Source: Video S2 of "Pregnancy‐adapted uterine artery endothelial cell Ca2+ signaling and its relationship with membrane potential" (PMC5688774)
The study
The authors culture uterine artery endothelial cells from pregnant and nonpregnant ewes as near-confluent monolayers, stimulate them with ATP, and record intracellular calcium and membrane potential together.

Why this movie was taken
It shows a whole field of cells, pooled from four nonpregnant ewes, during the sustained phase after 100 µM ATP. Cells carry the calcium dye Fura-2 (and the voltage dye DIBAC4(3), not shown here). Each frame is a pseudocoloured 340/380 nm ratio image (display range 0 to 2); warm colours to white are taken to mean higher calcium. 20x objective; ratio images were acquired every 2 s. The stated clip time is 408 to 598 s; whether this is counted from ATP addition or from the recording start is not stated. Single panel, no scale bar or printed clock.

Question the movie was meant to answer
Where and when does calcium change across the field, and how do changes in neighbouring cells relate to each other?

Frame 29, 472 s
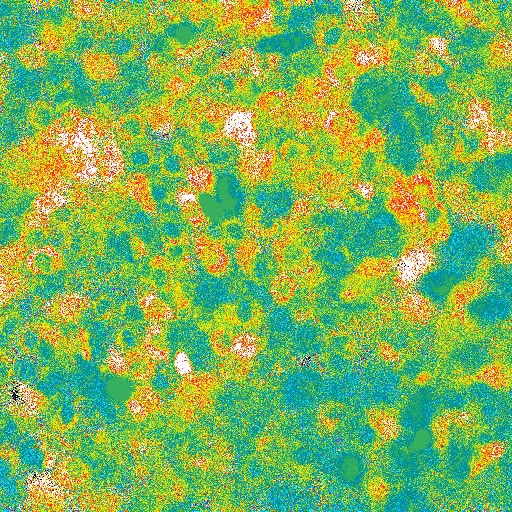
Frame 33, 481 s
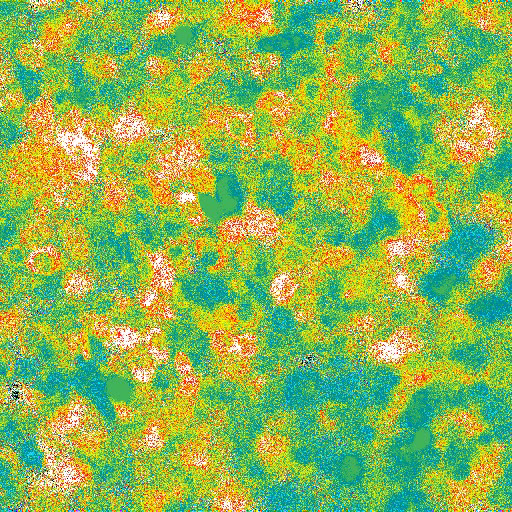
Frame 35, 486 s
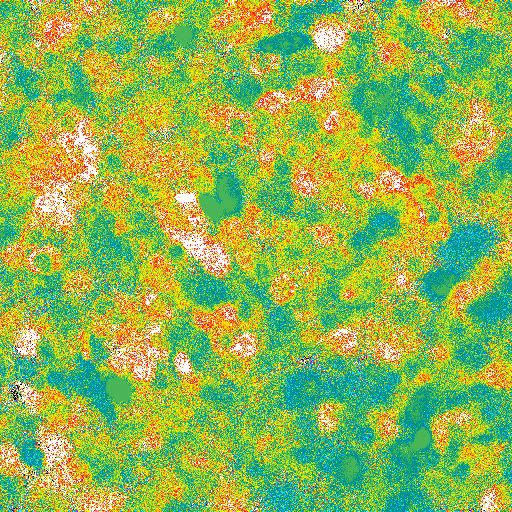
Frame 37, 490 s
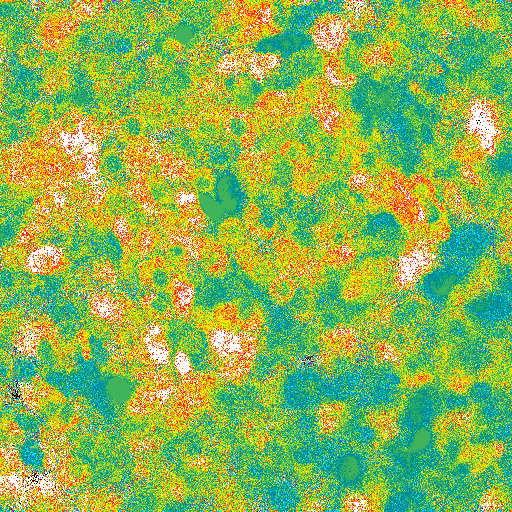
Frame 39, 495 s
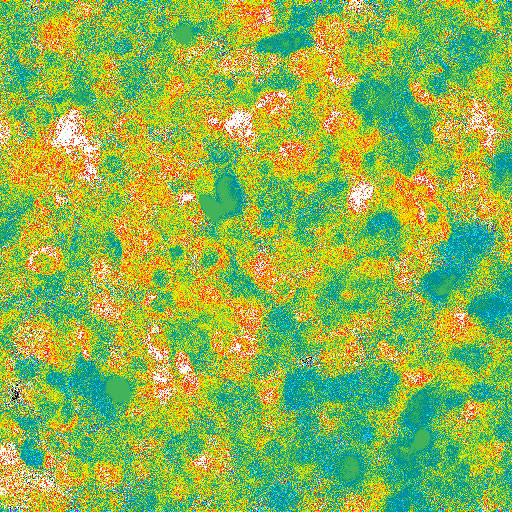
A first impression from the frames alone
A cell pair becomes locked, keeps step for six irregular bursts, then slips. Seen: the crescent-marked cell bursts near 422-424 s without a comparable strip burst, then next with the strip at 468 s. They share bursts at 468, 486, 500, 522, 545 and 561 s (intervals about 14 to 23 s), then fire one update apart at 589 and 593 s. Joint firing thus starts as the field-wide rise builds and loosens after it fades. Staying in step through uneven intervals argues for coupling or a common input; the solo burst and the slip argue against one multinucleate cell. Inference: effective coupling may depend on baseline calcium or IP3 bringing both cells near threshold, without any change in the Cx43 junctions.

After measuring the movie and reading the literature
Two neighbouring vessel-lining cells pulse together, then slip
In one sheet of artery-lining cells whose calcium bursts are otherwise uncoordinated, one pair of touching cells fired apart, then together six times running at uneven intervals, then one movie update apart; why is untested.

Uterine artery endothelial cells from nonpregnant ewes are described as bursting individually after ATP, without the waves seen in pregnant cells. The observation is that two touching cells in this field fall into step and later drop out of it. What would prove coupling (a membrane stain, dye transfer, Cx43 block) does not exist for this movie, and the field-wide test for neighbour synchrony came out negative.

The pattern itself is there. The movie holds 43 distinct images, each shown about twice, so one update is about 4 to 4.5 s. In nuclear traces the crescent-marked cell bursts alone at 422 s while the strip is low. Both then burst together at 468, 486, 500, 522, 545 and 561 s: 6 of the crescent cell's 8 bursts. Finally the strip fires at 589 s and the crescent cell at 593 s. Neither disc lights in the other's solo event, so this is not blur, and two nuclear shadows argue for two cells. The strip was not entirely quiet earlier: it made weak rises at 431 and 454 s.

Chance is not excluded. Shuffling each cell's own intervals rarely gives six in a row (0.00012), and the pair ranks first of 285 nearby pairs; 1 or 2 of 4,864 distant pairs do as well. After the search, chance would supply about 0.06 to 0.12 such pairs, or 0.35 by run length alone. A cell 149 px away tracks the strip almost as well over the whole movie (0.52 against 0.58).

The best reading, untested, is weak local coupling of two independent bursters. A third neighbour joins at 2 of 6 joint bursts, so shared local input is possible. The strip starts clearly first in only 1 of 6, so no leader can be named.

The idea that rising baseline strengthens coupling is not supported across pairs: neighbour correlation does not rise with the field in either movie. In this pair the joint bursts do fall at slightly higher field levels (0.50-0.57) than the two non-joint ones (0.453, 0.498), but the last joint burst and the slip barely differ.

The pregnant movie shows no such pair, 0 of 57, a weak test. The paper does not trace the pair, though Figure 5 appears to print its solo and joint states. Small linked groups within asynchronous endothelium are already reported in intact artery (PMC4836367). What is left is one before-during-after example: a new case of a known kind. The 35-minute, 2 s record would show whether it recurs.

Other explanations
1. Chance match of two irregular bursters, found by looking: about 22%. For: far pairs sometimes do as well; selected by eye; 285 near pairs available. Against: shuffle p, adjacency, matched shapes.
2. Common local input with no direct coupling: about 18%. For: a third cell (172,230) fires at 486 and 541 s. Against: it is silent in 4 of 6 joint bursts.
3. One cell with two compartments: about 4%. For: the bodies look continuous in joint bursts. Against: two nuclear shadows and solo bursts in both directions.
4. Encoding or spill artefact: about 1%. Repeats and dropped raw images coarsen timing only; a strip burst hidden just before 422 s should have left a visible decay.
Not testable here: whether junction strength itself changes.

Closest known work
Nearest: PMC4836367 (opened, passages). Intact artery endothelium with acetylcholine; after the first wave activity is asynchronous, but small groups of cells appear linked by oscillatory waves with no fixed direction. Same: small linked groups in uncoordinated endothelium. Left as new: one pair seen before, during and after a one-to-one run, in nonpregnant uterine artery cells.
PMC5226819 (opened, passages): model in which gap junctions phase-synchronise unequal neighbours. Same mechanism; simulation only.
PMC4873241 (opened, passages): HUVEC networks with gap-junction-dependent oscillations that are NOT synchronised between neighbours; a contrary case.
PMC3405138 (not opened, abstract): Cx36 and synchrony of Ca2+ transients in insulin cells.
PMC3973360 (not opened, abstract): lock and slip in paired flagella.
PMC5688774 (source, opened): field-level asynchrony.
The earlier Yi 2010 and 2011 papers were not found, so prior description there is not excluded.

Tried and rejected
Optical spill (strip disc flat or falling in the crescent's solo burst and vice versa). Drift or gain change (saturated patch flat). Field-wide pacing: r stays 0.55 after removing the field mean. General neighbour synchrony: not found. Synchrony rising with baseline across pairs: not found in either movie. Circular shifts: 0.55 unshifted, 0.33 best shifted. Repeat in S1: none. A burst at 442 s missing from the movie: suspected from Figure 5, but the panel matches frame 7, a clock offset. Strip as steady leader: dropped, only 1 of 6 joint bursts shows it clearly.

